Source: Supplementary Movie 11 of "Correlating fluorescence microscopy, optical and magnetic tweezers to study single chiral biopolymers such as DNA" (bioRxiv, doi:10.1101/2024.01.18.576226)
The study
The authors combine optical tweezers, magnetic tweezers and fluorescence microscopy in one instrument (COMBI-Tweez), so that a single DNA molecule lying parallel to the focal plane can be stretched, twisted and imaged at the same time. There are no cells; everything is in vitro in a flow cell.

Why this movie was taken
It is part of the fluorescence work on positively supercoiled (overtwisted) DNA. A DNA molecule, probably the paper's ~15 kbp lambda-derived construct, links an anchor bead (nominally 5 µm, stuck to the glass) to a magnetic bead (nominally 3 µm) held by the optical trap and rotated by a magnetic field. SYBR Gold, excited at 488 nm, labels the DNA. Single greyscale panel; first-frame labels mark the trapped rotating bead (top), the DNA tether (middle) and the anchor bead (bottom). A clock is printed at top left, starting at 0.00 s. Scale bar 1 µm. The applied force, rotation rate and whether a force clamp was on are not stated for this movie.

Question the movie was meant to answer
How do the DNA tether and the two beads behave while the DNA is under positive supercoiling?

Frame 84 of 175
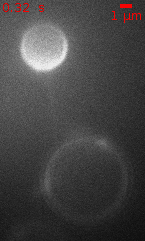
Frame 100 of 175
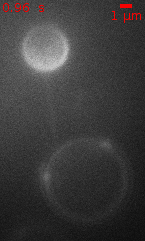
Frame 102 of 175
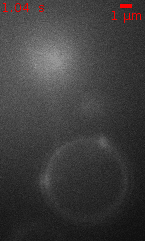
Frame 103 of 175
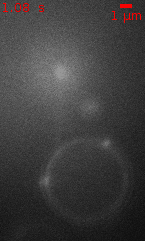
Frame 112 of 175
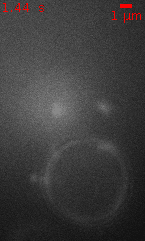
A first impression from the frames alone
Bead escapes within one or two exposures, with almost no prior shortening and no visible plectoneme. Seen: the bead gap holds to about 0.1 µm for 1 s and a faint straight strand persists to about 1.00 s. By 1.04 s the bead has left its position and the focal plane, and it then travels to the anchor. Known: buckling of overwound DNA can be abrupt, but a first loop normally takes up little length, and a stiff trap should resist a small shortening. Inference: buckling at a tension close to the trap's escape force, a cascade once the bead passed the trap edge, or a trap that was already weak. The authors read it as buckling pulling the bead out, but the frames do not resolve the buckle.

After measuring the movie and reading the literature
Overtwisted DNA pulls its bead from the trap
In one recording, a bead held by light and tied to an overtwisted DNA blurs and leaves its place within about two video frames and then travels to the other bead, which is the trap loss the authors already describe; what triggers the last step cannot be seen.

Overtwisted DNA shortens and pulls on whatever holds its ends. Here one end is on a fixed bead and the other on a magnetic bead held by a soft optical trap. The question was whether the sudden loss of that bead needs a special explanation. The decisive tests cannot be run from these files: there is no force, laser power or turn count for this tether, and no rotated nicked control.

The event is real, in one tether. After 76 frames of frozen title the clip runs at 0.04 s per frame. The bead creeps 1.3-1.9 px towards the anchor, about 0.1-0.15 um, mostly in the first 0.6 s, then stays put, while the anchor is steady to 0.05 px. It blurs in frame 101. In frame 102 it is a haze whose core already lies about 12 px towards the anchor, though a straight tether is still detected (z 8.5). It then travels to the anchor, fastest at first. The frames therefore give one blurred image before clear displacement, and motion during the exposure could make that blur. The lack of a plectoneme is weak evidence, since one below about 2 kbp would be missed in a single frame.

Of five other movies opened, one (Movie 3) shows the same kind of loss: the bead blurs and moves about 0.6 um over a few frames, then crosses to the anchor. Four show none. In Movie 9 a snapped tether leaves the bead trapped. In Movie 2 an untwisted tether moves a bead 0.98 um and back, in focus; that this bead survives a larger displacement than the creep in Movie 11 speaks for a weaker hold here, or for a displacement present before the clip began.

The first reader supposed a stiff trap. The paper says stiffness was set low, 10 pN/um, with stable trapping only to a few pN. A 0.1 um shortening is then about 1 pN (inference). The authors report that overtwisting raises the force until the bead leaves, from 1.7 to 2.2 pN as extension fell 0.2 um in one tether, with five behaving alike, and they cite Movie 11 for this. The published version, PMC10980717, repeats it.

Tether-driven loss from a shallow trap is the best account, at about 80%. The reader was right that no buckle is resolved. Whether the trigger was a buckle, steady tension with chance escape, or a weak trap is untested. The idea that the bead leaves along the optical axis rests on one frame of one escape, is not cleanly repeated in Movie 3, and is given 10%. The finding is already in the source paper.

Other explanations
Shares add to about 100%; the first two together make the 80% for tether-driven loss.
1. Abrupt buckle as final trigger (authors' legend): 35%. For: flat position then sudden loss; n = 5 reported losses. Against: no loop or plectoneme seen, though one under about 2 kbp would be missed.
2. Steady tension with thermal, rotational or axial escape and no discrete buckle: 45%. For: soft trap, earlier creep, blur in frame 101 and transiently in frames 90-93. Against: no rise in displacement in the last 0.4 s.
3. Trap power dip or weak hold: 15%. A tensioned tether would draw the bead in just the same. Frames 90-93 and the small creep fit a weak hold. Untested; no power record.
4. Tether break or flow as cause: about 4%. Movie 9's bead stays trapped after a snap; the bead here ends at the anchor and the loose blob moves differently.
5. Splice or stage jump: about 1%; clock continuous, anchor steady.

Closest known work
PMC10980717 (opened, passages): nearest known; the published version of this paper, with the same event and explanation. What is left beyond it is only the frame-by-frame description here (small creep, blur in frame 101).
PMC6301789 (opened, passages): visible plectonemes nucleating on 20 kb dye-supercoiled DNA; no trap and no bead loss.
PMC10783501 (opened, passages): intercalators including SYBR Gold (19.1 degrees untwisting per dye); no bead loss in the passages read.
PMC6481052 (abstract only): absorption hampers stable trapping of superparamagnetic beads in Gaussian traps; bears on a weak hold.
PMC5831119 (abstract only): lateral magnetic tweezers. Abrupt-buckling papers recalled from memory were not found by the searches and are not used.

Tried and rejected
Escape locked to rotation phase: x wobbles at 2.05 Hz in Movie 11 (24 frames, two cycles) and 2.1 Hz in Movie 3, but edge sharpness in Movie 11 fits 1.75 Hz, phases at escape differ (0.22-0.29 against 0.98-0.15), the signals are different, and the paper states 1 Hz. Not supported.
Plectoneme on the tether: on-tether filter maxima exceed the off-tether strip in nearly every frame because the tether itself is bright; no new peak before escape.
My first draft said the bead had barely moved in frame 102 and that focus failed before sideways travel in both movies; the core at y about 60 in frame 102 and Movie 3's 0.6 um movement go against this, and it is withdrawn.
Template tracking in Movie 2 was disturbed by the anchor (minimum correlation 0.5) and replaced by a circle fit. Gravity as the cause of the travel: about 2 um/s by general estimate, about ten times too slow for the first step.

